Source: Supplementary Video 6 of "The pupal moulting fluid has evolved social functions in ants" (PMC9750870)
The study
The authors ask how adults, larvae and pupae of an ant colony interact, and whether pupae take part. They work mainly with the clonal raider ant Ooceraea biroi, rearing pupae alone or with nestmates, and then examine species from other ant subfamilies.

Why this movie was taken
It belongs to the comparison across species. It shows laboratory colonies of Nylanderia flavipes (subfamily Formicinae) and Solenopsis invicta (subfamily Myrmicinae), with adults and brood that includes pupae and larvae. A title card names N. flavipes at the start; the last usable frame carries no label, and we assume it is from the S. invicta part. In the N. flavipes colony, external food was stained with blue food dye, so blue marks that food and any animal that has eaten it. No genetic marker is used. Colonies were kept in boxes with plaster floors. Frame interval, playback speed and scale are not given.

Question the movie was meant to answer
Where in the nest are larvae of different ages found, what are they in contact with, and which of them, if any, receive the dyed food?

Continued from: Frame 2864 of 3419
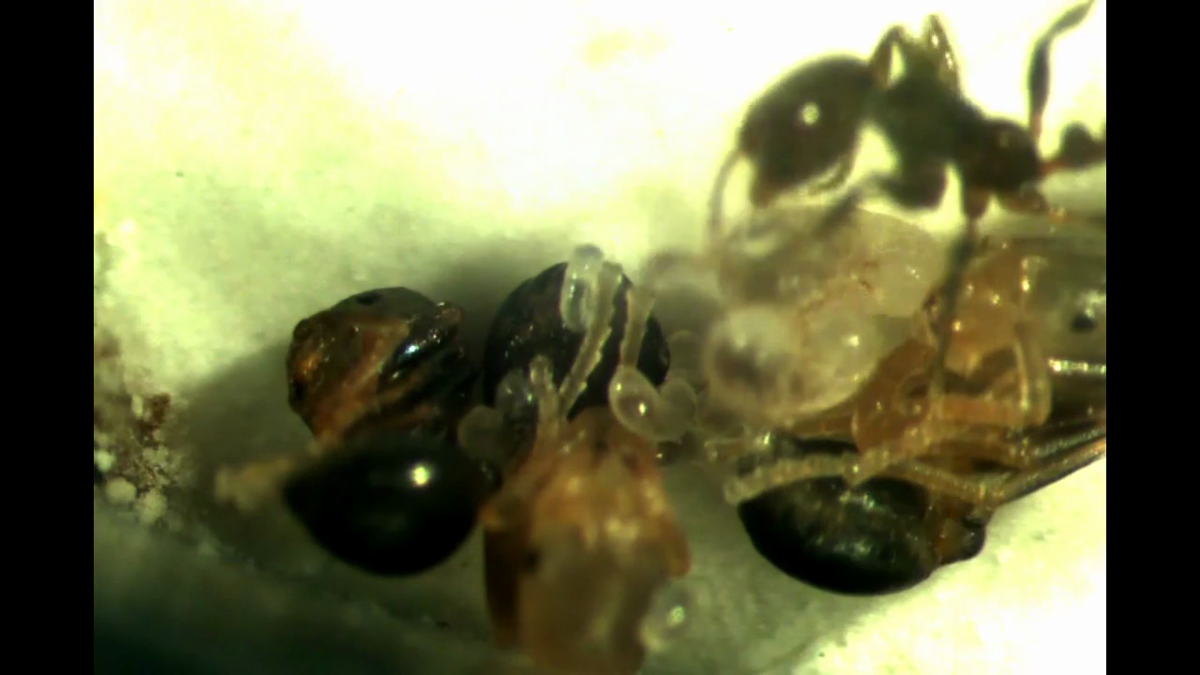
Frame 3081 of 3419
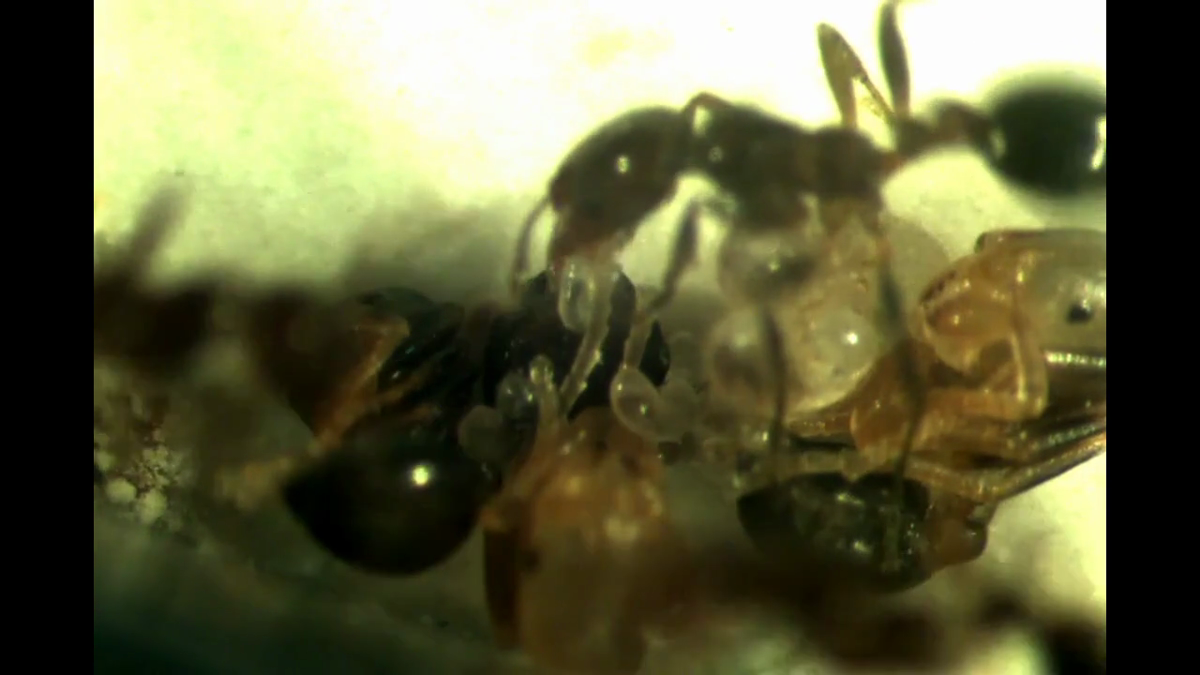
The attending worker turns from the larger larvae back to the young on the dark pupa, which it had visited briefly before. It first sweeps an antenna out ahead, steps forward over the clump, reaches the dark pupa with the antenna, then lowers its head until its mouthparts are at or very near the same small translucent body, where they remain. It is probably licking or inspecting this young larva after recognising it by touch and smell. Feeding, or licking fluid from the pupa's cuticle, would look similar, and I see no droplet passed. Returning to one spot shows that this place draws care, but not whether the larva or the pupa is the attraction.

The young are not carried off: the small bodies on the dark and tan pupae keep their places, so workers appear to tend them where they lie. Their contact with pupae therefore persists during care as well as without it.

The larger larvae shift as the worker moves over them, and a second now also shows a dark core, making gut contents likelier in both. Other workers, out of focus, return over the pile.

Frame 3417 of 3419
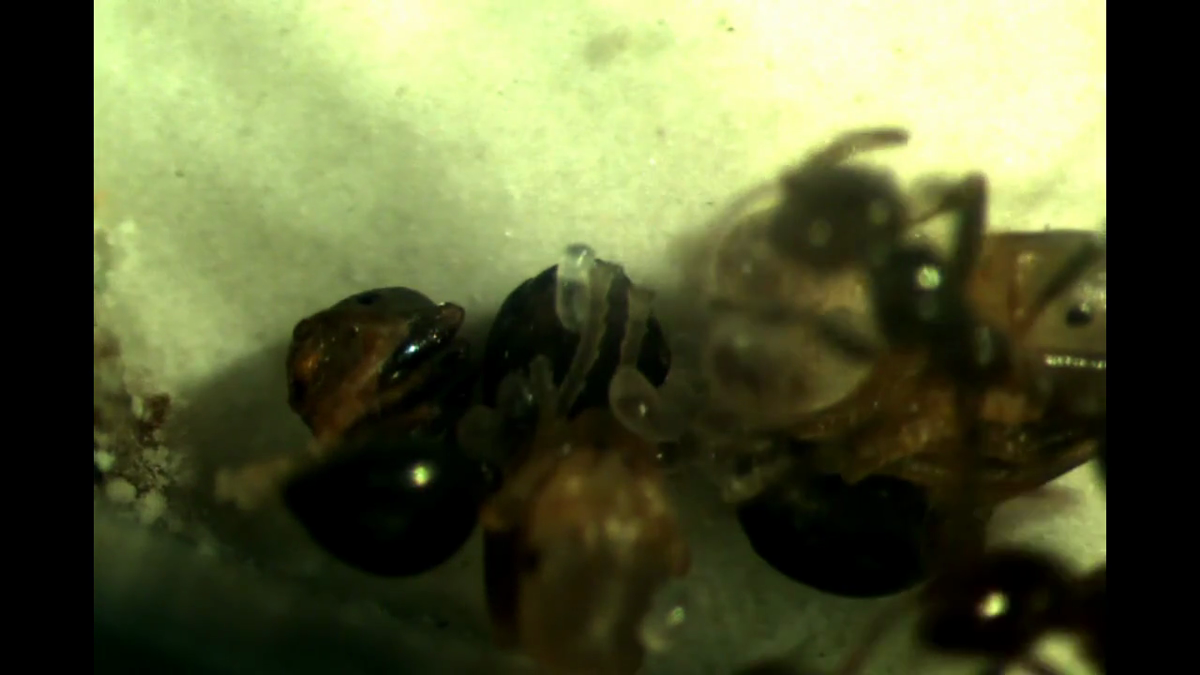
The worker keeps its head beside the young larva on the dark pupa for most of this interval, lifting slightly away midway and lowering again, then raises its head and turns back over the larger larvae. The long stay suggests licking or close inspection rather than a passing check, but no droplet is seen, and its mouthparts could equally have been on the pupal cuticle.

Once it turns away, the tiny larvae are still in place on the dark and tan pupae, so they were neither carried off nor displaced by the visit. The larger, dark-cored larvae regroup as its legs move among them, and it ends with its head above that clump, so one nurse serves both groups of larvae in turn.

As other workers clear away, another dark pupa shows its eye and tightly folded appendages, strengthening that identification. The colony thus ends with its youngest larvae on exposed pupae and larger ones clumped alongside. That position gives the young access to pupal fluid, but the movie does not show them drinking it.

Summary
Ant workers forage and tend the brood, and where they keep larvae determines what those larvae can reach. In N. flavipes (frames 106–1898), the queen stayed beside a pile where whitish young, the smallest possibly eggs, lay against an uncocooned pupa from frame 106 until the view left it around frame 1702. A pale nurse lay under her head with its face in the pile, its spread mandibles against translucent young once the view sharpened (about 880–1657). A second worker stayed at her waist with a dye-tinted piece, probably food, at its mouthparts. Roaming workers met or stood over the callow (about 475–500 and 1363–1420), and one inspected a dyed mass at 827. Outside the pile, dye lay on or inside other bodies that were probably larvae; an adult's appendage reached one of them between 1705 and 1898.

In S. invicta (title at 1905, colony by 2010), a worker's departure revealed tiny larvae on exposed pupae. An attending worker briefly put its mouthparts to a probable young larva on a dark pupa (about 2209–2227), handled a clump of larger larvae, returned to the same spot from about 3049, and turned back to the clump near 3370. The young stayed in place, so their contact with pupae persisted with and without care. Neither colony showed larvae drinking or a visible food transfer.

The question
The movie answers this partly. In N. flavipes, undyed young touch the pupa (frames 855–1632), while dye accompanies probable larvae lying apart (1065, 1702–1898). Smooth bodies with dye inside suggest that some had eaten; ragged, sharp-edged pieces are probably solid food placed on larvae. Several of these bodies are large, but one small dyed oval shows that position separates the groups better than size. In S. invicta, tiny larvae rest on pupae and bulkier ones clump alongside (2437–3417). Two of these have dark cores, possibly gut contents, but dyed food is described only for the other species. The arrangement fits young larvae feeding on pupal fluid and older ones on external food, but exact larval ages, delivery of food and drinking are not shown.

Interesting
1. A fairly large, rounded larva in the N. flavipes pile is undyed (1051–1632), while a smooth oval lying apart, clearly smaller at the same magnification, carries dye (1702–1898). Size alone may not set diet; position, recent moulting or hunger could matter. I am fairly sure of the sizes, less sure that the oval's dye is in its gut. Test: mark and measure larvae, swap their positions, and quantify gut dye.

2. Ragged dyed pieces rest against large N. flavipes bodies (1065, 1702–1898), and the queen's attendant seems to hold one (106–1021). In fire ants, workers place solid pellets on last-stage larvae (PMC3127378); N. flavipes may do so besides any regurgitated liquid. Confidence is moderate, because no larval head or placement is visible. Test: film deliveries closely, offering solid and liquid food with different dyes.

3. One S. invicta worker twice put its mouthparts to the same spot on a dark pupa, where a probable young larva lay (2209–2227 and from 3049). It may be tending that larva, or both ant and larva may be drawn to fluid from the pupa. Confidence is low. Test: dye the moulting fluid, offer pupae of known age with and without larvae, and track dye in worker crops and larval guts.

